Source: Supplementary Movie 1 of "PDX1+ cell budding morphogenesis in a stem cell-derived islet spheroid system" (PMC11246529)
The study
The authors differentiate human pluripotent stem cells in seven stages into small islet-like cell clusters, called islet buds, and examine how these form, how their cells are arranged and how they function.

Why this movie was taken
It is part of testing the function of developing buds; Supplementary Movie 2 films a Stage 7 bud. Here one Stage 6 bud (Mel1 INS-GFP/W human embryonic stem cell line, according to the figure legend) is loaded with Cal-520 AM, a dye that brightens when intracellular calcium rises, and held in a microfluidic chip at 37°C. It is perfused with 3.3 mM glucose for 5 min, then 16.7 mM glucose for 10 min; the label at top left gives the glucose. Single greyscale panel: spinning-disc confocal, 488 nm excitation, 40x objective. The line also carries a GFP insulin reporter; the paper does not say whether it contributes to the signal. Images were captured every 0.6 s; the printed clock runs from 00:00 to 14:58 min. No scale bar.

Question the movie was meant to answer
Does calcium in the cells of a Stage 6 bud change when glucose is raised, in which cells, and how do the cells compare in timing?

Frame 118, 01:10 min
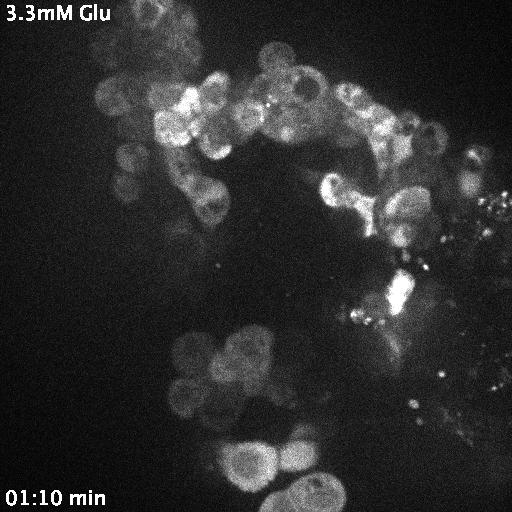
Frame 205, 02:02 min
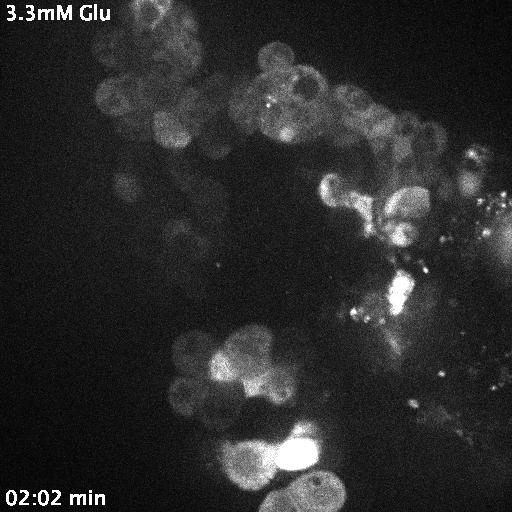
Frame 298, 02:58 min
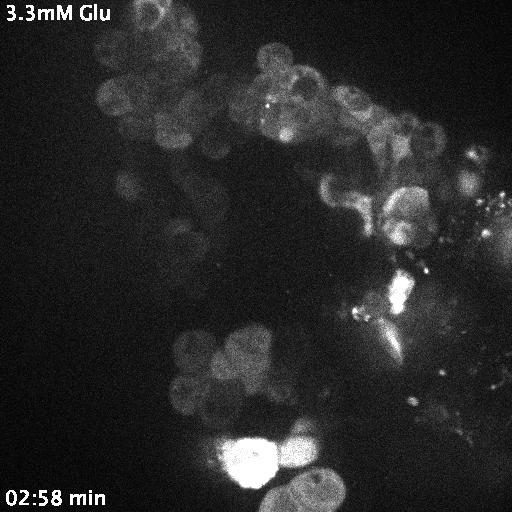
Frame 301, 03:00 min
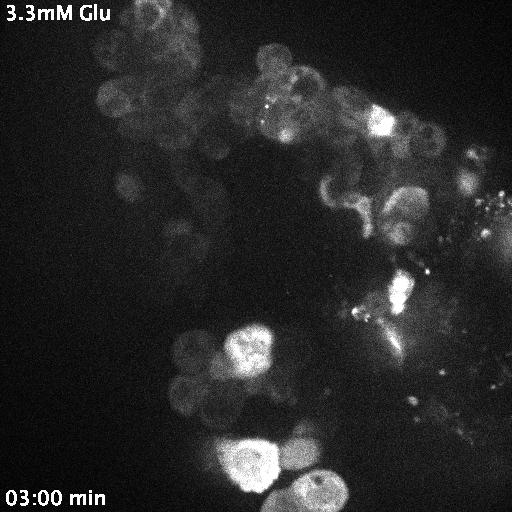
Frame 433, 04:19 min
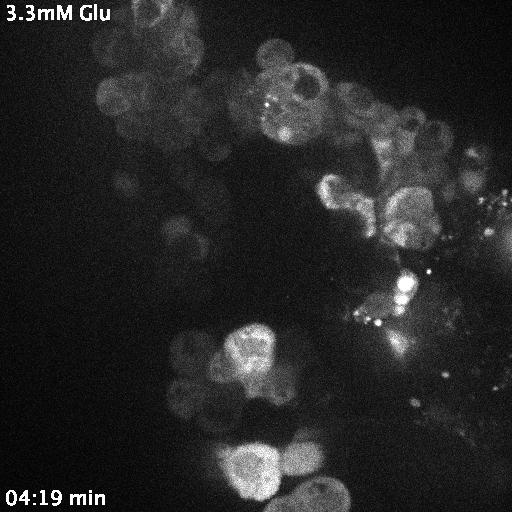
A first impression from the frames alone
Two distant cell groups fire within seconds of each other at both glucose levels. Seen: the pair and parts of the edge chain rise within about 5 s of each other near 01:15, 02:33, 03:03, 04:20, 07:31, 08:13 and 11:18, with no active cells visible directly between them. My count was 9 of 18 pair flares against about 3 expected by chance. Cells touching the pair often stay quiet. Inference: the link is selective and not set by contact in this plane. It could be a gap-junction route above or below the plane, a paracrine signal to which only some cells respond, or a shared disturbance. Because it exists at 3.3 mM, functional coupling may be present before glucose sensing matures.

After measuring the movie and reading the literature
Separated islet-bud cell groups flash together in calcium
In one young lab-grown human islet bud, a pair of cells and a chain of cells across a dark gap brightened within two seconds of each other in 8 of 17 pair flashes, about four times chance, while several cells beside the pair usually stayed quiet.

What is missing comes first. There is one Stage 6 bud, one optical plane, no blocker, stimulation or cell-type label. The cause of the link is untested, and the only other movie, at Stage 7, cannot replicate a selective link because most of that bud is synchronous.

The observation itself holds. A wedge cell and its round neighbour in the lower part of the bud flare as one (r=0.96). After removing acquisition-block boundaries, 8 of 17 pair flares fall within 1.8 s of a rise in the edge chain, against 2.2 by chance (p=0.0002; 10 of 17 against 4.5 within 5.4 s). This survives four thresholds, displaced regions, and correction over 29 regions. With widespread events removed it is 5 of 13 against 1.7. Images show cell-shaped rises, not glare.

The glucose claim needs care. At 3.3 mM it is 3 of 5 flares against 0.45; clear, but five events. At 16.7 mM it is 5 of 12 against 1.7, which becomes borderline (5 of 11 against 2.1, p=0.04) when the quiet final minutes are excluded, and is not significant in the 5.4 s window.

The link is neither private nor complete. About half of pair flares and 23 of 37 chain rises are unshared within 1.8 s. B2, across a gap below, joins 11 of 17; a right-hand cell (M5) and touching neighbour L1 join 6 each. Other neighbours join 2-3 of 17, but flare rarely, and a sizeable share of their few flares coincide with the pair. So contact in the plane does not predict membership well, but it is not irrelevant. Order varies.

A hidden route through cells outside the plane is my preferred inference. A blurred body between the groups lit up with them at just one of 13 events, and dim cells exist in the dark area. Paracrine signalling remains open. Debris motion was ordinary at most events but raised at the last two or three, so a disturbance is not fully excluded.

A practical warning: the bud-wide burst at frame 901 appears in 25 of 33 traces in one step, and 301 shows simultaneous steps. Both look like block breaks, probably with missing time.

The paper already plots response types that synchronise within and not between types; Type 3 resembles the pair by eye. Supplementary Fig. 10 has no calcium data. Distance-independent links at low glucose are known in mouse slices, and long-range synchrony and segregated human networks are reviewed. What remains is a modest spatial footnote from one bud.

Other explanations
1. Paracrine signal felt by some cells: about 25%. Fits selectivity and variable order; a source between the groups could give near-simultaneous rises. Untested.
2. Shared flow or mechanical disturbance: about 12%. Debris moves near its median at most of 13 events, but one patch moved above its 95th percentile at three of them (two of these, 1129 and 1192, clearly: 0.58 and 0.32 px against 0.30; the other patch also moved 0.22 against 0.16 at 1192). U2, U3, U4 and W join 0-1 of 17, against a field-wide cause. A pulse that moves nothing cannot be excluded.
3. Acquisition-block or illumination artefact: under 5%. Frames 901 (25 of 33 traces jump up) and 301 (9 fall, 4 rise) are suspect, but the strict count excludes them.
4. Glare: under 3%; gap patches change 0-3 grey levels, cells by tens.
5. Chance or post-hoc choice of the pair: under 5% overall (family-wise test), higher for the 16.7 mM part alone.
6. Similar intrinsic timing without coupling: about 5%; shifts of the train break the match.

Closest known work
Nearest: PMC3585390 (opened in passages), adult mouse islet slices: functional links roughly independent of distance in low glucose, distance-dependent in high glucose. Same: distant correlated cells at low glucose. Differs: 6 mM basal glucose, correlation rather than discrete flares.
PMC11246529 (source, opened): same bud, response types plotted, no spatial layout.
PMC9240343 (review, passages): long-range correlations; can arise from nearest-neighbour coupling with heterogeneity; human networks segregated into communities.
PMC9007585 (passages): larval zebrafish beta cells coupled in basal glucose, partly nerve-dependent.
Searches (titles and openings only) gave no closer stem cell-derived case. Left as new: only the spatial description, in one bud, of a shared timing across a gap at Stage 6.

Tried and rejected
Fixed leader: rejected for pair-chain; right-hand M cells lead the pair 8 to 2 (median -2.0 s) but p=0.11. Wave speed: not claimed (no scale bar, 1.8 s sampling). Private pair-chain link: rejected; B2, L1 and M5 share it. My earlier wording that neighbours follow a separate rhythm is narrowed: L2, L3, L4, L5 join only 3, 2, 3, 2 of 17 pair flares, but they have few flares of their own, and a sizeable share of these coincide with the pair (L2 3 of 8, L3 2 of 4, L4 3 of 6, L5 2 of 2). My earlier claim for V2 is dropped after correction (p=0.09). Boundary, glare and global events as full explanations: rejected. Limits: hand-placed fixed regions with up to about 8-10 px drift; some half-rise lags are mis-assigned, so medians only.

